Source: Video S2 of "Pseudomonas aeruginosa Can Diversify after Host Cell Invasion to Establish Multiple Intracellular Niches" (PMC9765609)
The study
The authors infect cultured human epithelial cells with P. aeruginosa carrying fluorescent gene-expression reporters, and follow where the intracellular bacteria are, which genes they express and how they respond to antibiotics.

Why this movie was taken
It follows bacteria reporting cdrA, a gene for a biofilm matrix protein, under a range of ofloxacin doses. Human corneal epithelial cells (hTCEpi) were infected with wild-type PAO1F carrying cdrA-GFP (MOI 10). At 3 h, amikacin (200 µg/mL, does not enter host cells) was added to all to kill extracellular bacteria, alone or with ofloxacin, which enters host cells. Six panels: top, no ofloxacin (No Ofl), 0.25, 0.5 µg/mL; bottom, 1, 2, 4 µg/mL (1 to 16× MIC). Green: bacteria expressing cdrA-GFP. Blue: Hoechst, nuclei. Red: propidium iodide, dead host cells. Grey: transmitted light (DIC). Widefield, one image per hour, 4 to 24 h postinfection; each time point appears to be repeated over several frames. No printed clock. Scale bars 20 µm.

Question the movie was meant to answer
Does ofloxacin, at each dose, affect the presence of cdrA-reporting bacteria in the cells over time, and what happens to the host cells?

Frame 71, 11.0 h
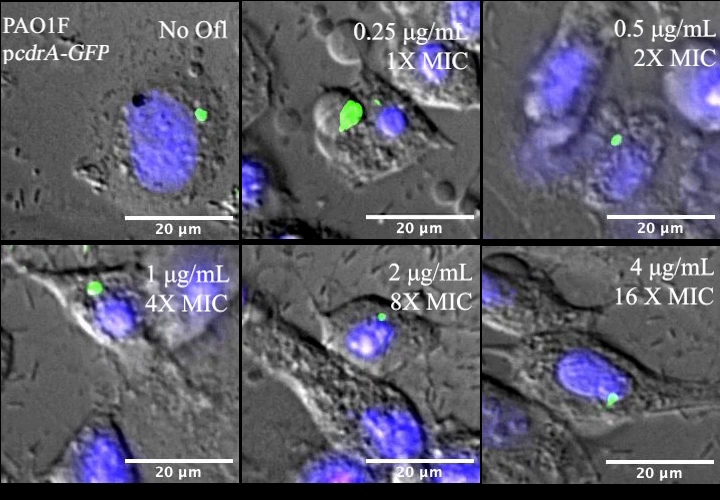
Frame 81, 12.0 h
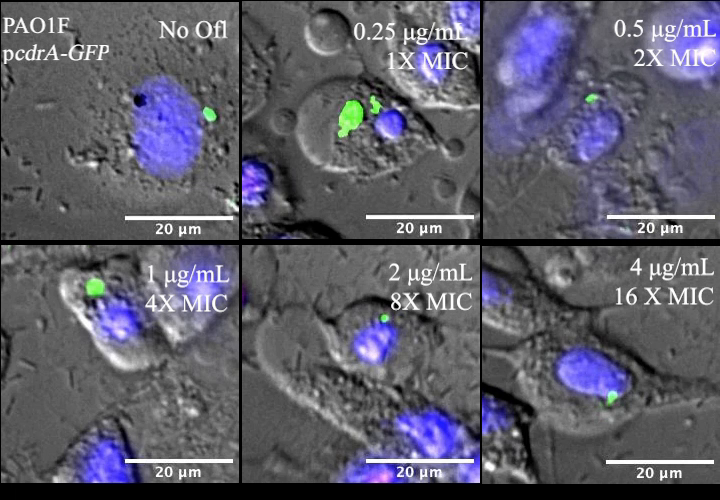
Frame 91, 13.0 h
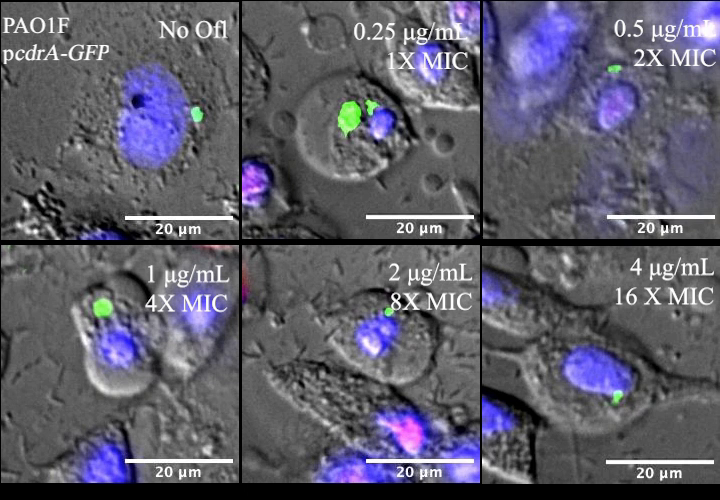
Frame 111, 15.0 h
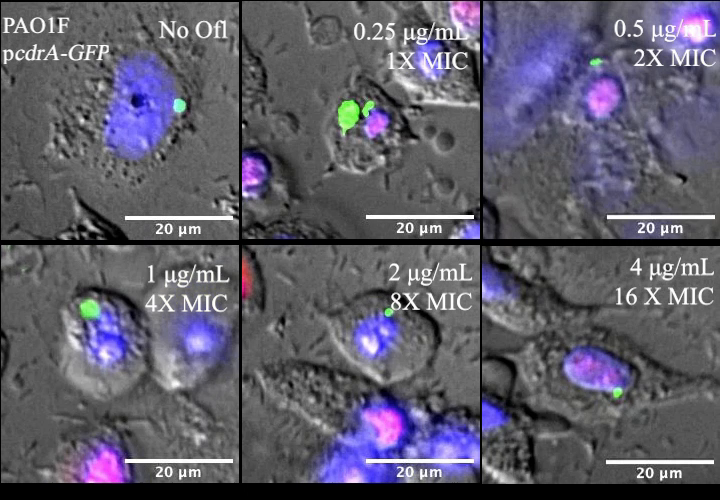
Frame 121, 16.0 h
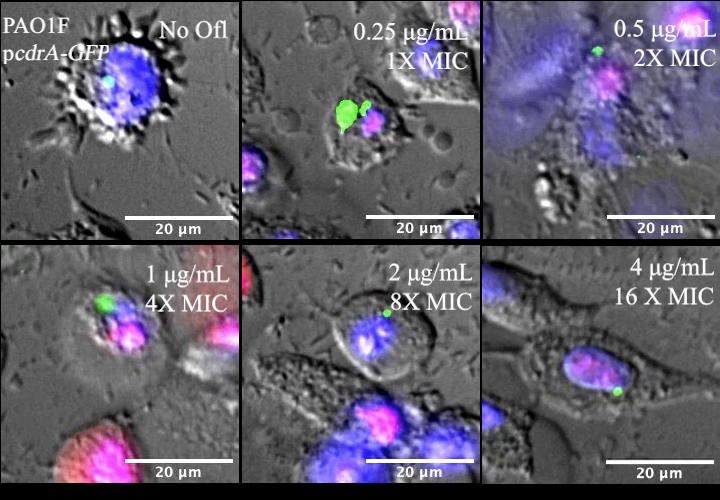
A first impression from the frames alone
Untreated reporting bacteria gain and keep a Hoechst signal while most drug-exposed reporters stay GFP-only. The untreated spot is pure GFP up to about 10 h. From about 11-13 h it is mixed GFP and Hoechst, and it stays so to 24 h, including at 13-15 h when it still sits at the nuclear edge rather than over it. The 0.25, 2 and 4 µg/mL reporters stay GFP-only throughout; 0.5 µg/mL shows the overlap only at about 7-8 h and loses it by 9 h. Gram-negative bacteria normally limit Hoechst by outer-membrane exclusion and efflux. The gain could mean dye build-up in dense bacteria, reduced efflux, envelope damage or DNA in a matrix; its absence under drug could mean less DNA or induced efflux. The notes did not follow this in the untreated cell. Blur from nuclear Hoechst is the main alternative.

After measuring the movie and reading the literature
A bacterial spot takes up DNA dye
One of one untreated bacterial cluster followed shows its own blue DNA-dye signal at about 14-15 hours; after that the host nucleus lies too close to tell, and one of five drug-treated clusters shows an even clearer dye signal, so there is no sign that the antibiotic matters.

What the claim most needs, raw channels and depth, cannot be had: this is a merged widefield movie with one cluster per dose. The test of a drug effect therefore cannot be run, and the evidence there is goes against it.

Bacteria inside these corneal cells are exposed to Hoechst, a DNA dye meant for host nuclei. The first reader saw one untreated green cluster turn cyan and stay so, while most drug-exposed clusters stayed green.

Each hour is one image repeated ten times. I used blue minus red, which cancels the grey transmitted light, and compared the cluster with identical disks placed round the same nucleus at the same distance from its edge.

The local signal is real in one of one untreated cluster, firmly at one time point. It is pure green at 7-9 h. At 14 h its blue beats every control position and has the width of the bacterial spot. At 15 h, and more weakly at 10-13 h, it stands out only after correcting for the green baseline; raw values there overlap the controls.

Whether it persists is undetermined. From 16 h the cluster lies on or against the nucleus. Most readings are then near what the nucleus alone would give, but 16-17 h gives an excess of +35 to +71 in at least one method. At 21-24 h the side facing the nucleus is cyan and the far side greener, though still above the green-only baseline. So nuclear light contributes, and residual dye is possible.

The drug contrast fails. The 0.25 ug/mL cluster is a clean negative and 1 ug/mL nearly so, but the clearest local blue in the movie is at 0.5 ug/mL, 7-8 h, gone by 9 h. The 4 and 2 ug/mL clusters have small excesses at nuclear edges. In the two other time-lapse movies, 0 of 57 and 1 of 12 off-nucleus untreated readings carry even marginal blue, so the gain is not general; those movies use other reporters.

The passages read describe Hoechst only as a nuclear stain, yet Fig 1C has a blue body under a cdrA reporter and Fig 5A a cyan spot off the nucleus at 0.5 ug/mL. Fig 3D shows these cells only at 6 and 12 h.

Wild-type PAO1 is known to accumulate Hoechst, limited by outer membrane and efflux; heat-killed Salmonella stain at once. I infer ordinary, variable dye uptake, mixed later with nuclear light. Efflux, damage, death and matrix DNA are all untested. The transient 0.5 ug/mL event is the only oddity, and it is one object.

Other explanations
1. Nuclear blur explains everything. For: signal grows as spot-to-contour distance falls from 12 to 5 px; sham overlap at 10-13 and 15 h. Against: the 14 h peak exceeds every sham and is spot-shaped. About 15%; for 16-24 h alone it is the leading reading but not proven.
2. A nuclear lobe or tilted edge exactly under the spot. For: widefield; nucleus becomes bean-shaped. Against: blue has the spot's own width. About 7%.
3. Drug-specific biology. For: 0.25 and 1 ug/mL spots stay near zero for many hours. Against: 0.5 ug/mL is the brightest case; Fig 5A has a cyan spot at 0.5 ug/mL; untreated bacteria in sm001 and sm003 mostly lack blue; n = 1 per dose. Under 3%.
4. Envelope damage or death as the cause of (a). For: heat-killed Salmonella stain at once. Against: green to 24 h, but saturated GFP may outlast viability. Untested, 10-15%.
5. Matrix DNA or host DNA debris. No evidence either way. About 5%.
6. Ofloxacin's own fluorescence. Cannot explain the untreated spot; possible for the 0.5 ug/mL event, untested (search in a check found no test).

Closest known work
Nearest: PMC5666154 (opened): Hoechst 33342 fluorescence of wild-type PAO1 rises as DNA-bound dye accumulates, controlled by outer membrane and efflux. Same: species, dye. Differs: bulk bacterial suspensions, not vacuoles. Left as new: only a time course in one intracellular cluster, without mechanism. PMC6007937 (opened): heat-killed Salmonella bright at once in Hoechst, live wild-type limit it by efflux; other species. PMC9765609 (source, opened): tinted puncta visible, not discussed. PMC3776860 (opened): acidified vacuoles and ExoS; search for Hoechst, DAPI, DNA found nothing relevant. PMC10896071 (search result only, not opened): time-lapse of levofloxacin-treated P. aeruginosa.

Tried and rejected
Plain blue channel: includes DIC, no use. Straight line along the nuclear edge: geometry alone makes a peak at inner radii, so sham positions were added. Pure nuclear blur: rejected at 14 h only. Amplification of weak haze by saturated green: drug spots in comparable haze mostly give -10 to +17 but reach +34 at 4 ug/mL, 8 h, so it could account for part of the 10-13 h rise, not for 14 h. Off-nucleus readings above -5 in drug panels: 5 listed in sm003 at 0.5 ug/mL (up to +22, 6-9 h) and 2 in sm001 at 1 ug/mL; on viewing the sm003 field I saw no clear Hoechst peak, only pale green on bright DIC, so not counted as positives; the sm001 objects (area over 7,000 px) are whole cells filled with green and were not examined further.

